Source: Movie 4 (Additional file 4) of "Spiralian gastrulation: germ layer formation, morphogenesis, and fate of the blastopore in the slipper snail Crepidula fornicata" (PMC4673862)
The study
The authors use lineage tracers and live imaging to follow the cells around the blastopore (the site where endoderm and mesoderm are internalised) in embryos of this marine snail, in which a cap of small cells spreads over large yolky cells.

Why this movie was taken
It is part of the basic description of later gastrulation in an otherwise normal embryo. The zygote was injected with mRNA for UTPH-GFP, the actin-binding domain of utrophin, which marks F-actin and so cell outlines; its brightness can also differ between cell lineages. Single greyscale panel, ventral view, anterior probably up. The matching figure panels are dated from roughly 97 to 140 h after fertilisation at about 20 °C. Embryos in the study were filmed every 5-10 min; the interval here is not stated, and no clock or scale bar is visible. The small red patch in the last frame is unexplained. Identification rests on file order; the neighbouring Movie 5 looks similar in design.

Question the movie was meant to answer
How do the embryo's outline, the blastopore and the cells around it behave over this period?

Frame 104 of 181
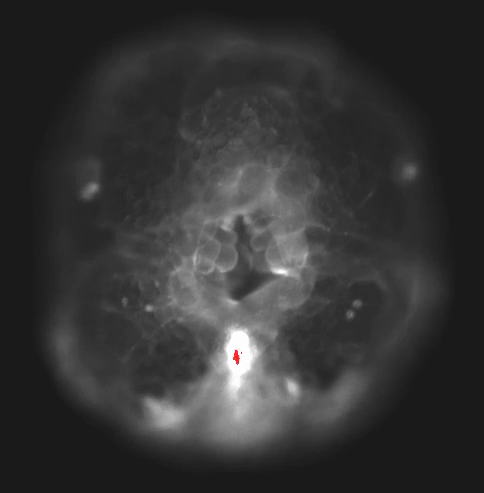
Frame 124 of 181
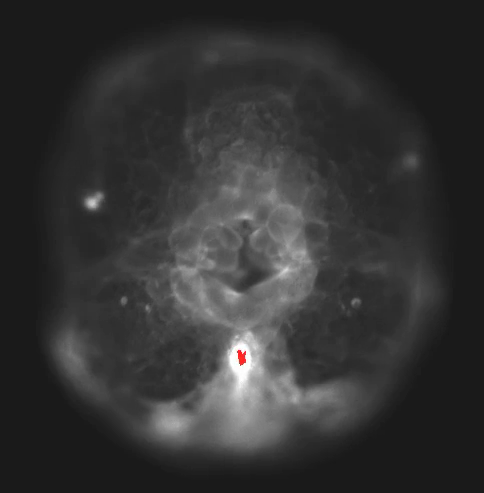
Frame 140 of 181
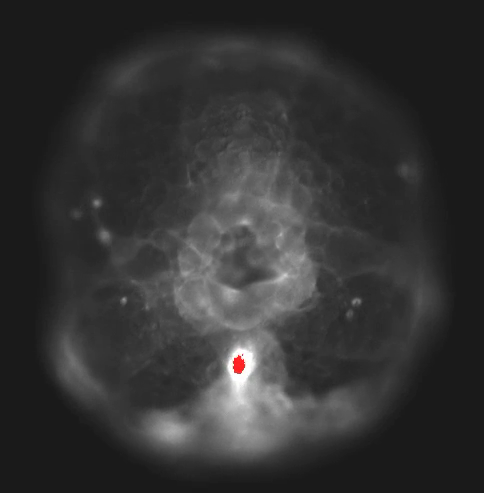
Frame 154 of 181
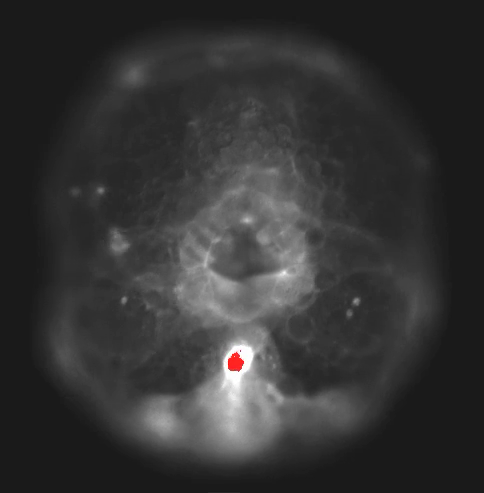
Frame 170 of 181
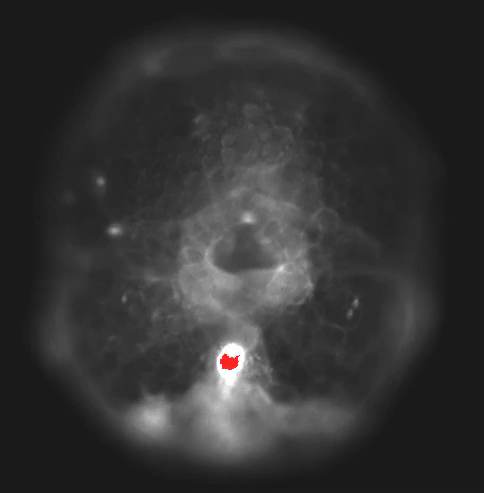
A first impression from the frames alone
The late rim has three lasting actin-rich points, replacing the earlier paired anterior foci. Seen: from frame 1 to roughly 98 the strongest rim spots are a pair at the anterior corners. They fade without visibly converging, and one anterior midline spot appears around frames 119-124 and persists. One lateral corner of the posterior lip carries a bright node continuous in place with the earlier straight band (frames 93-119), and the opposite corner becomes marked by about frames 150-165. Inference: the rim may be switching from a long-slit organisation to mouth corners plus an anterior hinge, where folding or tension concentrates.

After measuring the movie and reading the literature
Bright actin spots on a snail embryo's mouth rim
In one slipper snail embryo, two bright actin spots at the front of the slit fade and a midline spot brightens as the slit becomes a mouth, but that spot is lost about eight hours later, so the rim does not keep three lasting points.

The tests that would decide the mechanical claim (z-stacks, myosin, laser cuts, a lineage label in this embryo) cannot be run on these files. The tests that can be run went against it: three lasting rim points are present in 0 of 2 late embryos.

In the main embryo a slit-like blastopore shortens and widens into the future mouth. Parts of the first description hold. Two anterior foci are bright through most of the first 80 frames, though the image-right one is not among the eight strongest peaks at frame 31, and both fade in place between frames 81 and 117. A weak midline peak is already present at frame 95 beside them, brightens from about frame 116, and is one of the two strongest rim peaks in frames 150-180. It is separate from the left focus; the right inner focus is only about 8 pixels away. The image-right corner node persists from frame 90 to 179.

The rest does not hold. The image-left corner stands out only around frames 147-168 and is back to background by 179. A posterior-lip midline focus was missed and equals the anterior spot at frames 123-135. A rounded cell is as bright at frames 143-147. Movie 5 continues the same embryo: the midline spot is first or second ranked until frame 31, then lost by frame 37, about 8 h in all if there is no gap between the films. Loss coincides with rotation of the embryo, but the paper's panel at T+5 to T+10 h also lacks the spot, while both mouth corners are bright. By about 175 hpf the rim is a continuous ring.

Movie 8, the one independent late embryo, has at least seven rim foci of similar strength. Its one uncontaminated corner is a node where cell outlines meet, but it is no brighter than other rim peaks; its midline peak may be dye bleed.

The likeliest reading, inferred only, is that the spots accompany known events: ectomesoderm cells leaving the anterior rim, lips meeting at mouth corners, and perhaps the 2b2 midline cell. Against it, the authors saw no apical constriction in the entering cells. Folded membranes overlapping in widefield remain possible, as does a slight depth shift at frames 116-121.

The nearest paper opened is the source, whose Fig 2h-i display the late spots without comment. What remains new is a dated midline spot in one embryo.

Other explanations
1. Three-point mechanical frame: corners plus anterior hinge. For: midline spot and image-right corner are the two strongest rim peaks in f150-180 (D 41-61); both mouth corners bright at T+5 to T+10 h in Fig S2i. Against: three lasting points in 0 of 2 embryos, a fourth focus, midline spot lost. Tension untested. 0.1.

2. Optical overlap of folded membranes as the main cause. For: the rim folds inward and there is no z. Against: discrete nodes in confocal Movie 8, itself a projection. Not excluded. 0.2.

3. Midline spot is a displaced anterior corner focus. Against: peaks coexist at f95-113 and neither focus moves toward it. For: the right inner focus is about 8 px away. 0.05.

4. Focus change or display scaling. For: extra frame-to-frame change at f116-121. Against: no step in focus metrics, slow rise to f160. 0.05.

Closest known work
PMC4673862 (source, opened): nearest. Same embryo and panels, with slit-to-mouth change and lineages. What is left as new: only the timed fading of the pair and the rise and loss of the midline spot, in one embryo.
PMC5603038 (opened, keyword passages): same species, primary-quartet fates; nothing on rim actin in the passages returned.
Abstract only: PMC5339884 (zippering in fly dorsal closure; there the opening closes, here it stays open), PMC4309897 (actomyosin at gap edges), PMC10112930 (actomyosin cables around fly primordia). None was opened, so none is a tested match.
Five searches gave no report of rim actin foci in a spiralian mouth.

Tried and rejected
Migrated corner focus as source of the midline spot: rejected for the left focus, unlikely for the right inner focus. Splice or repeat: none flagged in f104-181. Focus jump: no step. First Movie 5 track seeded on the wrong point, discarded and redone. First Movie 8 hole detection drifted to yolk from frame 40, discarded; replaced by fixed-box peaks. DiI bleed makes the image-left half of Movie 8 unusable for brightness. Left-corner backward track before f143 moves to a probable cell edge at (195,259) and is not used. End of Movie 4 matches start of Movie 5: correlation 0.89, plus stray spots.

